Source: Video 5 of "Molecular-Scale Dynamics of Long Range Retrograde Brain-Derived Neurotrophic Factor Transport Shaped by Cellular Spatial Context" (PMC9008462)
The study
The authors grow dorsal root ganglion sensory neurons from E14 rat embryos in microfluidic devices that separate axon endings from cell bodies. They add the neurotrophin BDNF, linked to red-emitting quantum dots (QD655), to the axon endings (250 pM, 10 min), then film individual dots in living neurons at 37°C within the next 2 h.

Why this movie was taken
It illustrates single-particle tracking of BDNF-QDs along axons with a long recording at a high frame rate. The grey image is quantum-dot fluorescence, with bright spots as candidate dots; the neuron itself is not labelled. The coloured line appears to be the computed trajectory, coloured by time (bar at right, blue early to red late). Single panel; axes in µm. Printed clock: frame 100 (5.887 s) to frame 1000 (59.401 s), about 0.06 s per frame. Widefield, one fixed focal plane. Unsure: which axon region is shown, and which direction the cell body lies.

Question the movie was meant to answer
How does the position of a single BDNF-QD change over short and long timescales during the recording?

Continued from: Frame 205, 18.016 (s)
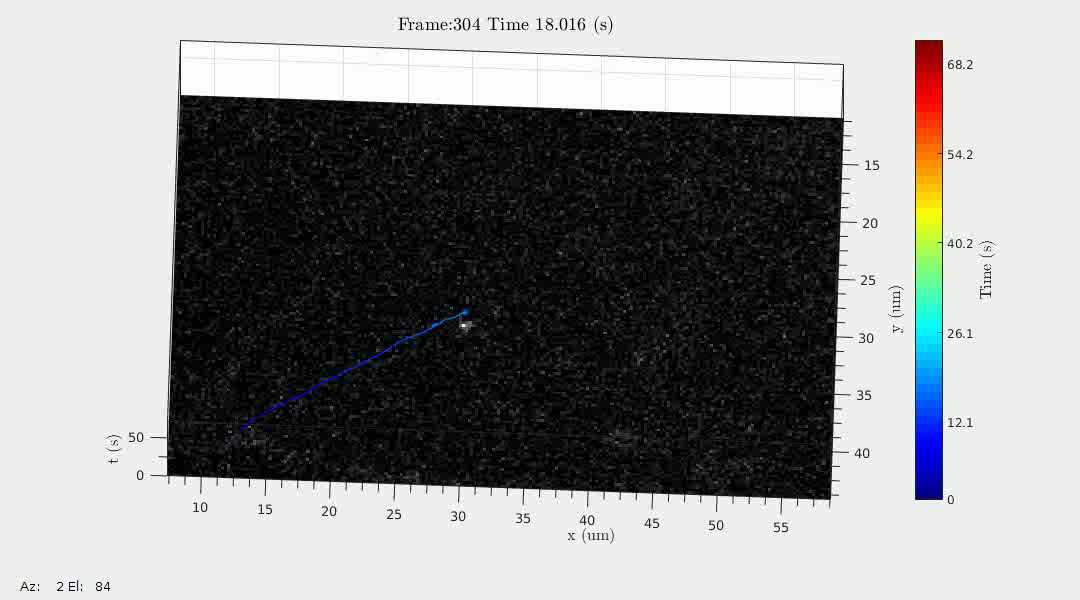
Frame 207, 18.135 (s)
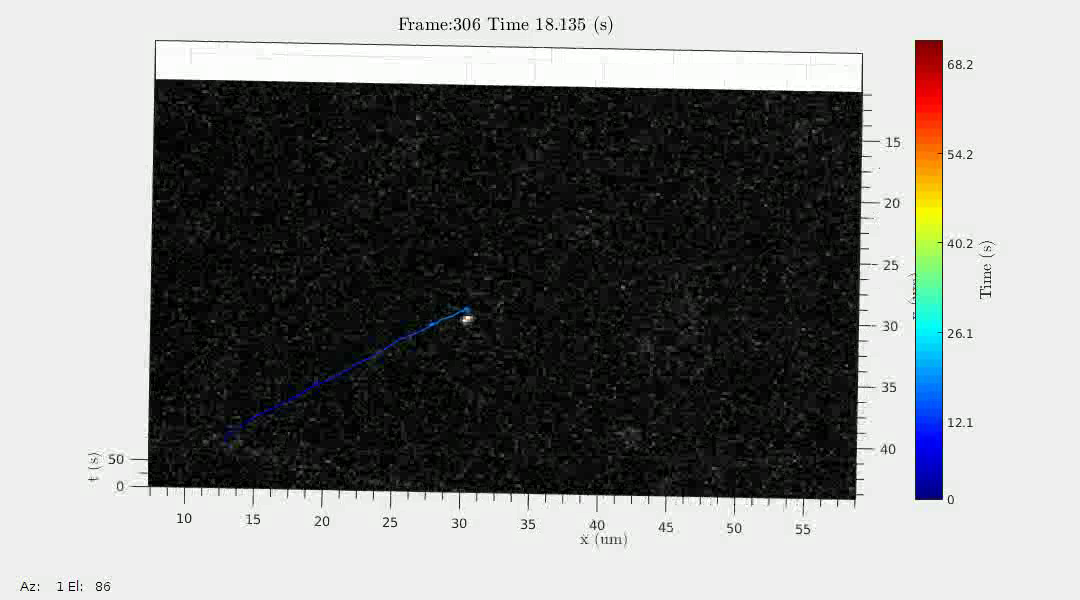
The endosome presumed to carry BDNF shows no clear change in its transport over these 0.12 s. Corrected for the tilted axes, its BDNF-QD goes from about 30.0 to 30.2 or 30.4 µm in x, with y still near 30 µm. That step matches what motors, likely dynein, would give at the usual 1.6 to 2 µm/s, but it is no larger than the reading error, so it could equally be wobble around a tethered position.

Taken with the previous interval, the cargo has advanced roughly 0.5 to 0.6 µm in 0.36 s, close to its ordinary running speed. The slowing just before was therefore brief at most, and a recurring kinesin–dynein standoff here has little support so far. The dot remains bright, so blinking does not limit this reading.

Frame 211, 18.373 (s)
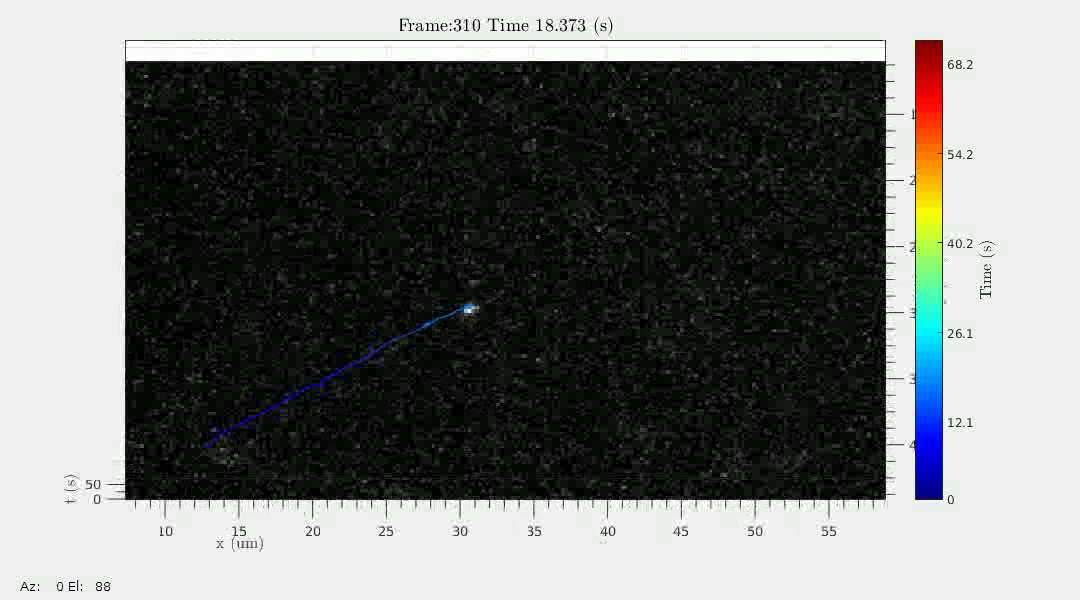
The endosome presumed to carry BDNF shows no clear change in its transport over these 0.24 s. Its BDNF-QD creeps from about 30.3 to 30.6 µm in x, with y near 29.8 µm, a step no larger than the reading error. Since 17.8 s, though, it has covered roughly 0.9 µm along its path in 0.6 s, about 1.5 µm/s. That matches its ordinary running pace, so the motors are still at work.

The nearly overhead view now shows the cargo's route with little distortion: about 21 µm, almost straight, in 18.4 s. The net speed of about 1.1 µm/s falls below the 1.6 µm/s running speed, as expected because the stalls and slow start cost time. Repeated stops without a lasting change of course fit a cargo confined to one narrow axon, with one motor type, likely dynein, prevailing after each stop. Microtubule switching within that axon would remain unseen.

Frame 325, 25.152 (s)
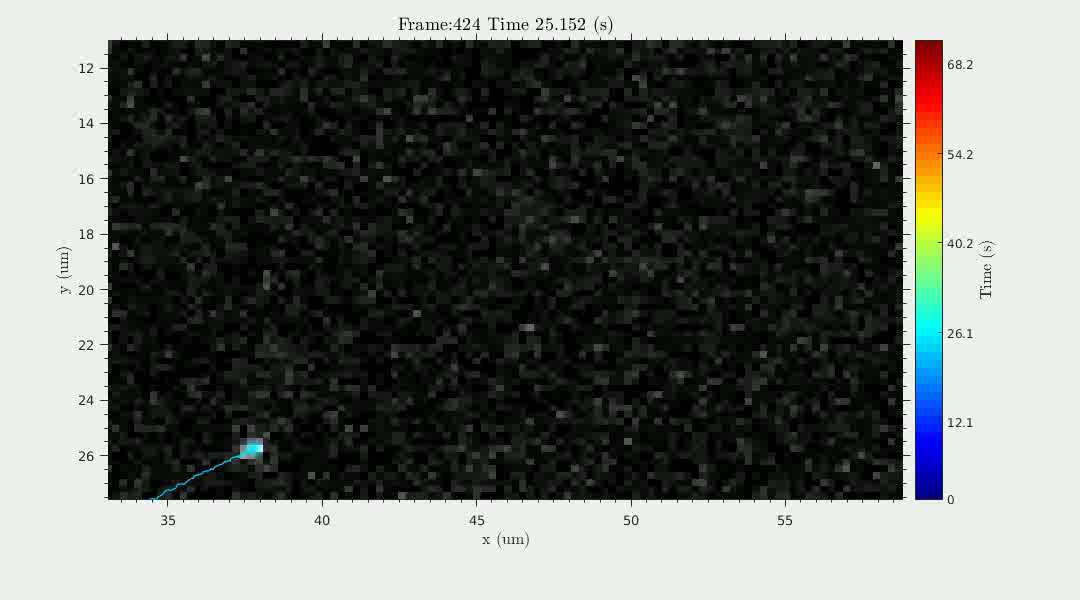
The motors, likely dynein, keep moving the endosome presumed to carry BDNF along the same heading, but in alternating fast and slow stretches. The BDNF-QD advances about 8 µm in 6.8 s, a mean near 1.2 µm/s. It covers the first second at about 2 µm/s, slows to roughly 0.6 µm/s between 20.6 and 21.8 s, recovers to nearly 1.8 µm/s, then drops to about 0.5 µm/s after 24 s. The track is now gathering beneath the dot, so the cargo may be stalling near 37.8 µm in x and 25.8 µm in y.

The fast step to 19.4 s shows that any pause around 18 s was brief. Repeated slowing without visible net reversal fits changing motor engagement, local obstacles or short-lived kinesin opposition, which these data cannot distinguish. At higher magnification the track shows kinks of roughly 0.1 µm, which could be localization error or real sideways wobble of a tethered endosome inside the axon.

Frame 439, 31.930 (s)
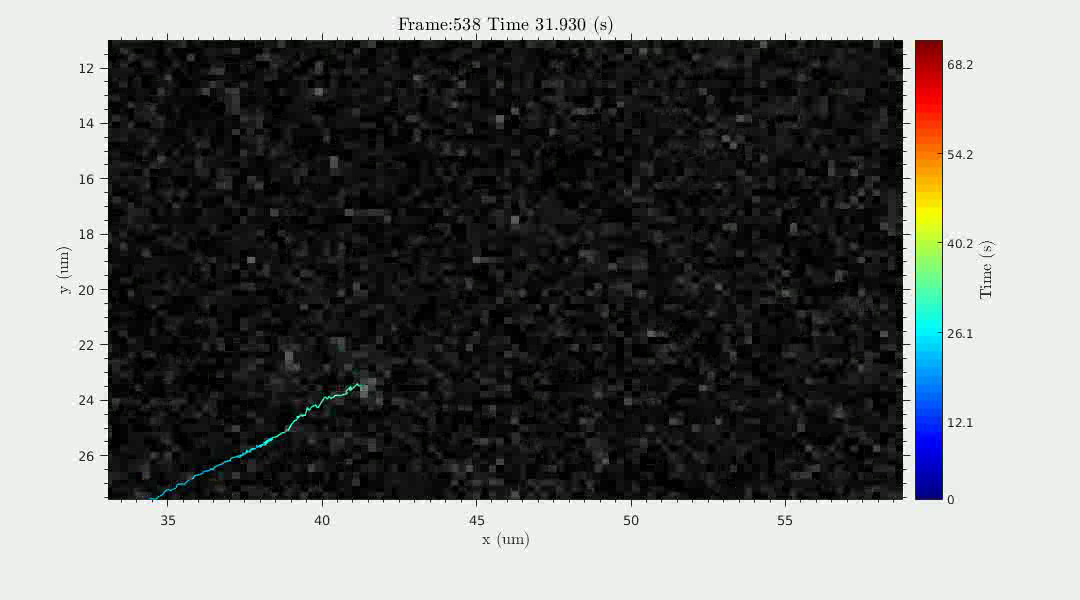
The motors, likely dynein, now move the endosome presumed to carry BDNF more slowly and haltingly, about 4 µm in 6.8 s, or 0.6 µm/s. The BDNF-QD creeps on to about 38.4 µm in x by 26.6 s, slips back roughly 0.3 µm while bright, and regains that point by 27.4 s. It then runs at about 1.4 µm/s for a second, stops again from about 28.4 to 29.6 s with another small backward step of 0.2 µm, and continues near 0.9 µm/s. Each slip exceeds the scatter of the positions and is followed by recovery, as expected if the cargo stays tethered while kinesin pulls briefly or dynein loses its grip.

As it leaves the first stop, the cargo veers more steeply for about 1 µm, then regains nearly its old heading, offset sideways by roughly 0.3 to 0.4 µm. It may have switched microtubules or sidestepped an obstacle, but a bend in the unseen axon would look the same.

The path is also more jagged afterward. From about 29 to 32 s the dot repeatedly fades almost to background, from blinking or defocus, so poorer localization may explain part of that wobble; the first stop and slip, and the veer itself, occurred while it was bright.

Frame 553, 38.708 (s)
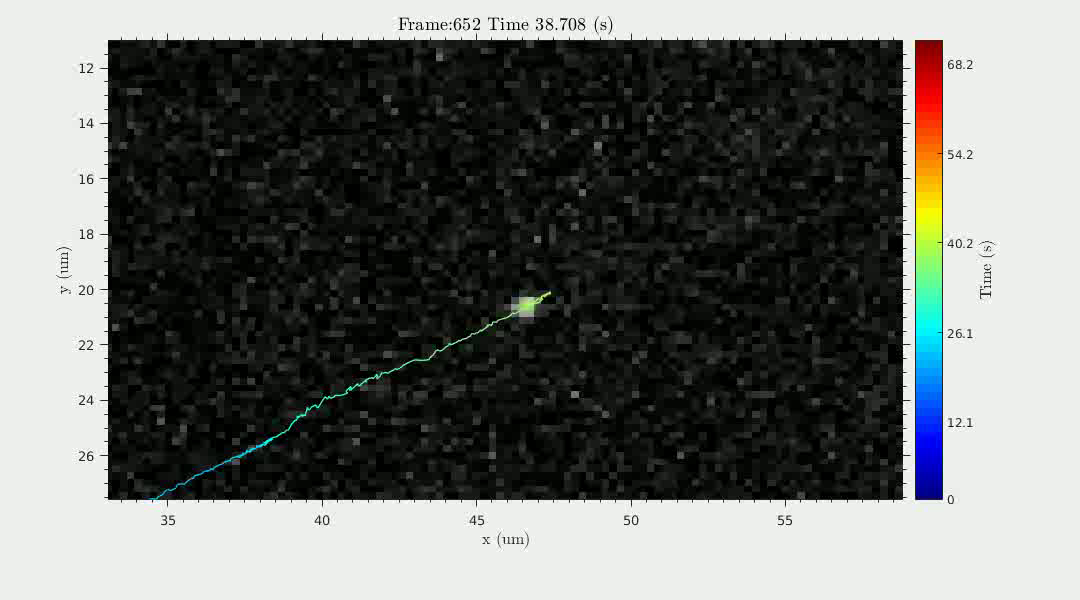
The endosome presumed to carry BDNF makes its largest reversal so far. After advancing about 6.5 µm, its BDNF-QD reaches roughly 47.3 µm in x and 20.1 µm in y, hesitates there from about 37.4 to 38.1 s, then moves 0.8 to 0.9 µm back along its own track by 38.7 s, at a little over 1 µm/s. The dot is bright and the step far exceeds the reading error, so this is real backward movement, two to three times the earlier slips.

Before that, the motors, likely dynein, pulled it at a varying pace: about 0.9 µm/s, then 1.4 µm/s until 35.3 s, about 0.5 µm/s until 36.3 s, and 2 µm/s just before the stop. The dot went dark for a moment near 36.4 s but reappeared farther along the same line, which fits quantum-dot blinking while transport continued.

Because the backward step retraces the path, the cargo probably remains tethered to the same microtubule bundle. Kinesin may have briefly won, or dynein may have let go, allowing the endosome to slip or recoil from an obstacle. In sensory axons with artificially tethered endosomes, recoil after dynein detachment lasts only about 0.15 s (PMC4674899); the half second of steady backward travel here leans toward a kinesin pull, but does not prove it. The track is smoother than around 30 s, supporting poor localization of a dim dot as part of that earlier jaggedness.

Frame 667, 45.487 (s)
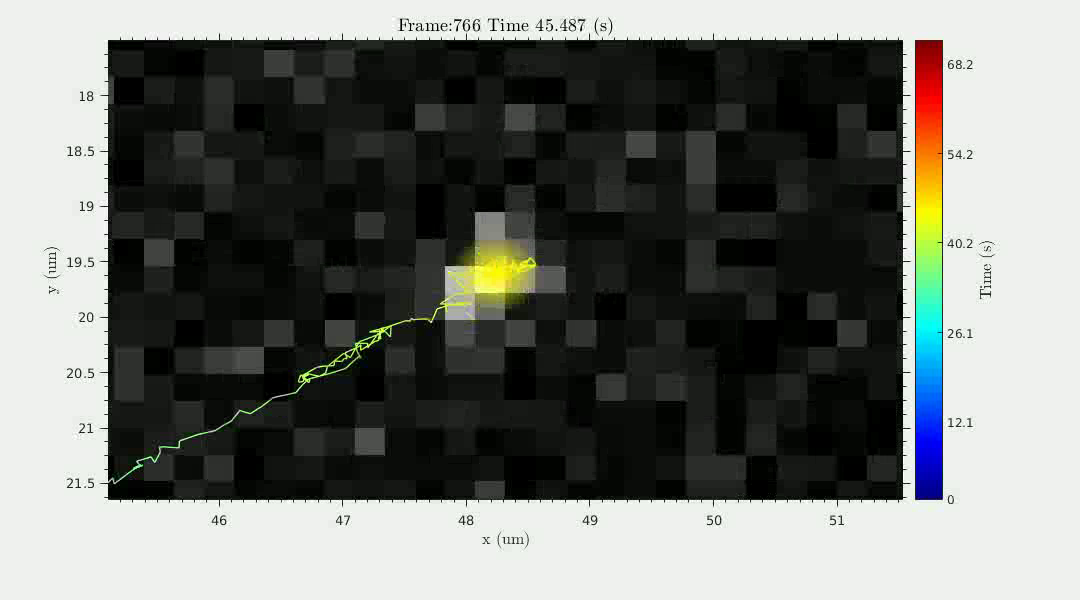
The motors, likely dynein, recover from the reversal but then lose their drive, leaving the endosome presumed to carry BDNF in its longest stall since the run began. The BDNF-QD retraces the lost stretch and passes its former front, reaching about 47.8 µm in x by 41 s at roughly 0.6 µm/s. It then shifts within less than 1 µm until 45.5 s, touching 48.5 µm before sitting about 0.3 µm behind that point.

The backward and forward passes overlap within about 0.1 to 0.2 µm, supporting the idea that the cargo stayed on the same microtubule bundle. Its later wobble, mostly along the axon's presumed direction, fits a tethered cargo with kinesin and dynein nearly balanced, or dynein held at an obstacle; free diffusion over 4 s would probably spread farther.

The sharp sideways zigzag near 48 µm coincides with a very faint dot around 42 s, so it is probably mostly localization error. The stall itself persists while the dot is bright, so it is real.

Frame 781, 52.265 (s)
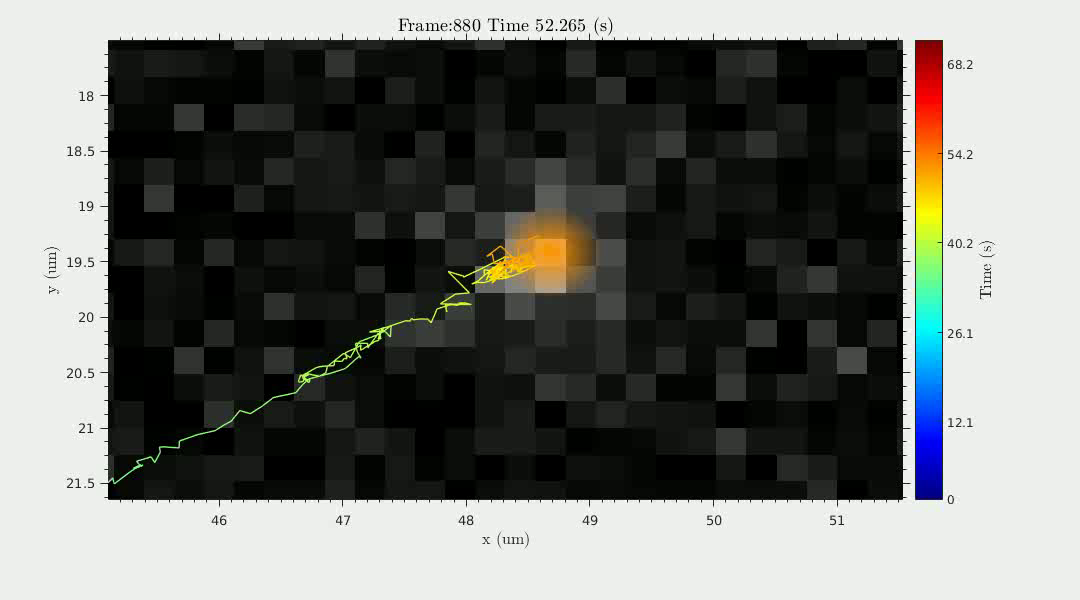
The motors, likely dynein, cannot restart the endosome presumed to carry BDNF until about 51.9 s, so the stall lasts more than 10 s, by far the longest since the run began. From 45.5 to 47.4 s the BDNF-QD stays within about 0.1 µm; it then wanders back and forth between about 48.2 and 48.5 µm in x until 51.8 s, and ends at about 48.6 to 48.7 µm, slightly beyond its former front.

Its excursions retrace a narrow band along the earlier heading and do not widen with time: its mean square displacement along the path levels off near 0.03 µm² after about one second. That is confined motion, which fits a tethered cargo held by an obstacle or by balanced dynein and kinesin better than an endosome diffusing freely along the axon.

The dot is dimmer in the second half and repeatedly near background from about 50.8 to 51.8 s, so poorer localization probably contributes to the larger scatter, especially to the sideways loop. The last forward steps, from 51.9 s, come with the dot again localized and could be motors re-engaging, but one step past the old front does not establish a new run.

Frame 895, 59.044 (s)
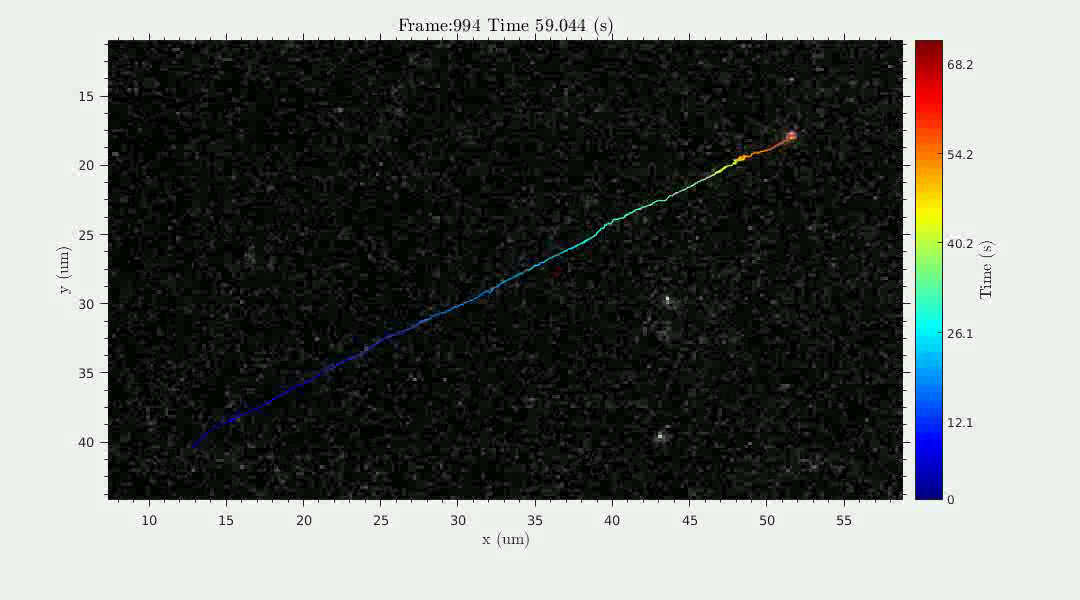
The motors, likely dynein, have broken the long stall, and the endosome presumed to carry BDNF resumes its old direction, although weakly. The BDNF-QD advances about 3.3 µm in 6.8 s, near 0.5 µm/s. It moves at roughly 0.65 µm/s until 54.5 s, slows to about 0.3 µm/s until 56.8 s, then recovers to about 0.6 µm/s. The late step past the old front was therefore probably the start of this escape, favouring motor re-engagement over a loosening tether.

The cargo leaves the stall at a shallower angle and steepens again near the end. It may have switched microtubules or passed around an obstacle, but a bend in the unseen axon would look the same.

Over the recording, the cargo has covered about 45 µm in one overall direction, a net 0.75 µm/s, built from steady runs of several seconds interrupted by stalls and brief reversals.

Other dots appear well away from the track once the whole field is shown again. One holds still, then dims and shifts about 1.6 µm in less than a second around 57 to 57.9 s before holding again, so a second particle is probably mobile, although two blinking dots trading places is not excluded while it is so faint. Two others keep their positions to within about 0.2 µm while their brightness varies, as stalled or stuck particles would.

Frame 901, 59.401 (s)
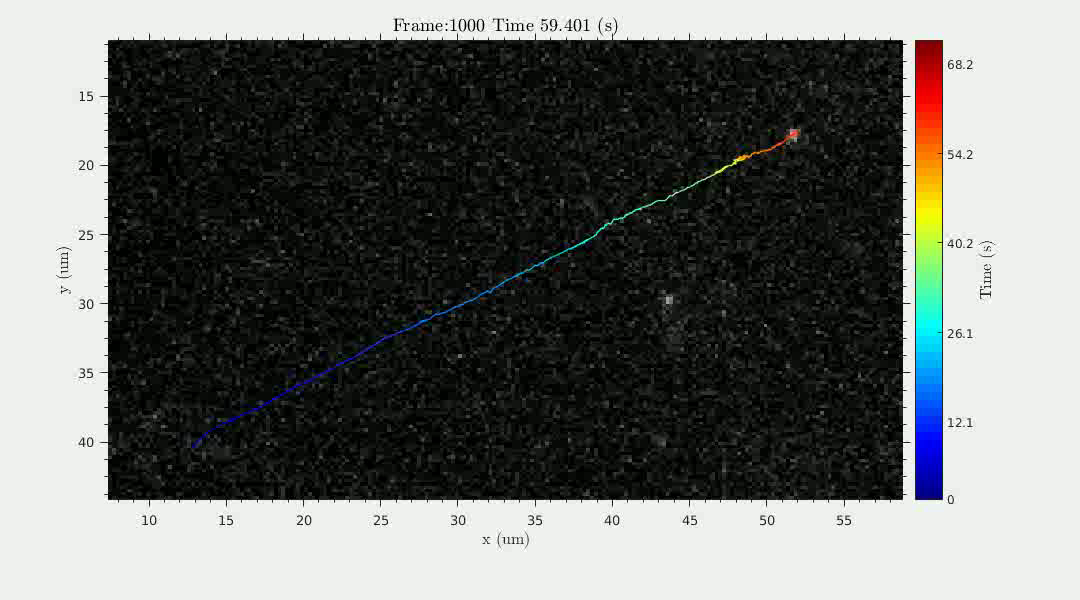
The endosome presumed to carry BDNF shows no resolvable change in transport over this last 0.36 s. Its BDNF-QD advances about 0.2 to 0.3 µm on the same heading, which is what the recent 0.6 µm/s predicts but also about the reading error. Motors, likely dynein, are probably still pulling, and the recording ends before showing whether this recovery becomes a full run.

Seen as a whole, the cargo averaged about 1 µm/s up to 32 s but only 0.4 µm/s afterward, mostly because of the long stall. A changing motor balance or a more crowded axon could explain this.

An untracked dot about 14 µm away stays in place in this interval while its brightness varies. It had shifted about 1.6 µm roughly two seconds earlier, so it is more likely a paused, mobile particle than one fixed to the surface. Another fades without visible displacement and has held its place since the whole field came back into view, as a stationary particle that blinks or defocuses would.

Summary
In known work, BDNF taken up with TrkB at axon endings travels to the soma in endosomes pulled by dynein, sometimes opposed by kinesin; dynein inhibition cut retrograde BDNF-QD transport by about 80% in cortical neurons (PMC9977295). Only the BDNF-QD is visible here, so endosome, motors, axon and retrograde direction are inferred.

The BDNF-QD stayed nearly still for about 3.5 s, advanced about 2 µm and slipped back 0.4 µm near 6.5 s. It then ran at roughly 1.6 µm/s until 15.3 s, stalled for about 1.5 s with another slip of about 0.4 µm, and continued in alternating fast and slow stretches. It slipped 0.3 µm near 26.8 s, after which its path shifted slightly sideways. Shortly before 38.7 s it went back 0.8 to 0.9 µm, then recovered. From about 41 to 52 s it barely progressed, before moving on at 0.5 µm/s. In all it covered about 45 µm along one narrow, almost straight path, as expected of motor-driven cargo confined to an axon.

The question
The movie answers this partly. Over the full minute the answer is clear: the 59.4 s frame shows about 45 µm of net travel in one direction, 0.75 µm/s on average. Over seconds, position changes unevenly: steady running (11.7 s, 14.6 s), stalls (17.4 s, 45.5 s, 52.3 s) and reversals, one large (38.7 s) and several of 0.2 to 0.4 µm (6.6, 16.5, 26.9, 28.8 s). Over tenths of a second, the dot moves a few tenths of a micrometre or less. In the quietest, bright part of the long stall (45.6 to 47.4 s) its position along the path scatters by only about 0.03 µm, so the small reversals are real; the jagged deviations around 30 to 32 s cannot be separated from localization error because the dot is dim. One trajectory also cannot show what is typical.

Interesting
The BDNF-QD retraced its own path within 0.1–0.2 µm when it reversed near 38.7 s, moving back at a little over 1 µm/s for about half a second. It probably stayed on the same microtubule bundle, through kinesin pulling or elastic recoil. I am confident of the reversal, not its cause. Acute kinesin-1 or dynein inhibition, with reversals counted over many tracks, would test this.

Transport slowed from about 1 µm/s before 32 s to 0.4 µm/s afterward, mainly through the long stall near 48 µm. During it the dot's movement was confined: its mean square displacement along the path levelled off near 0.03 µm² after a second, as for a tethered cargo. A local obstacle or balanced motors could explain it; the stall is certain, the cause open. Imaging labelled mitochondria and microtubules, and asking whether other cargoes stop at that site, would separate these.

Two untracked dots away from the path also moved. One went about 1.5 µm out and back between 6 and 8.6 s; another probably shifted about 1.6 µm near 57 to 58 s and stopped. They may be BDNF-QDs in endosomes switching direction or pausing, but no axon is visible around them. An axon label and a longer track of each would tell.

The path shifted sideways by roughly 0.3 to 0.4 µm after the 27 s stop. Microtubule switching or detouring round an obstacle is possible, but an axon bend is equally plausible. Confidence is low. Labelling the axon membrane and microtubules together with the dot would decide.

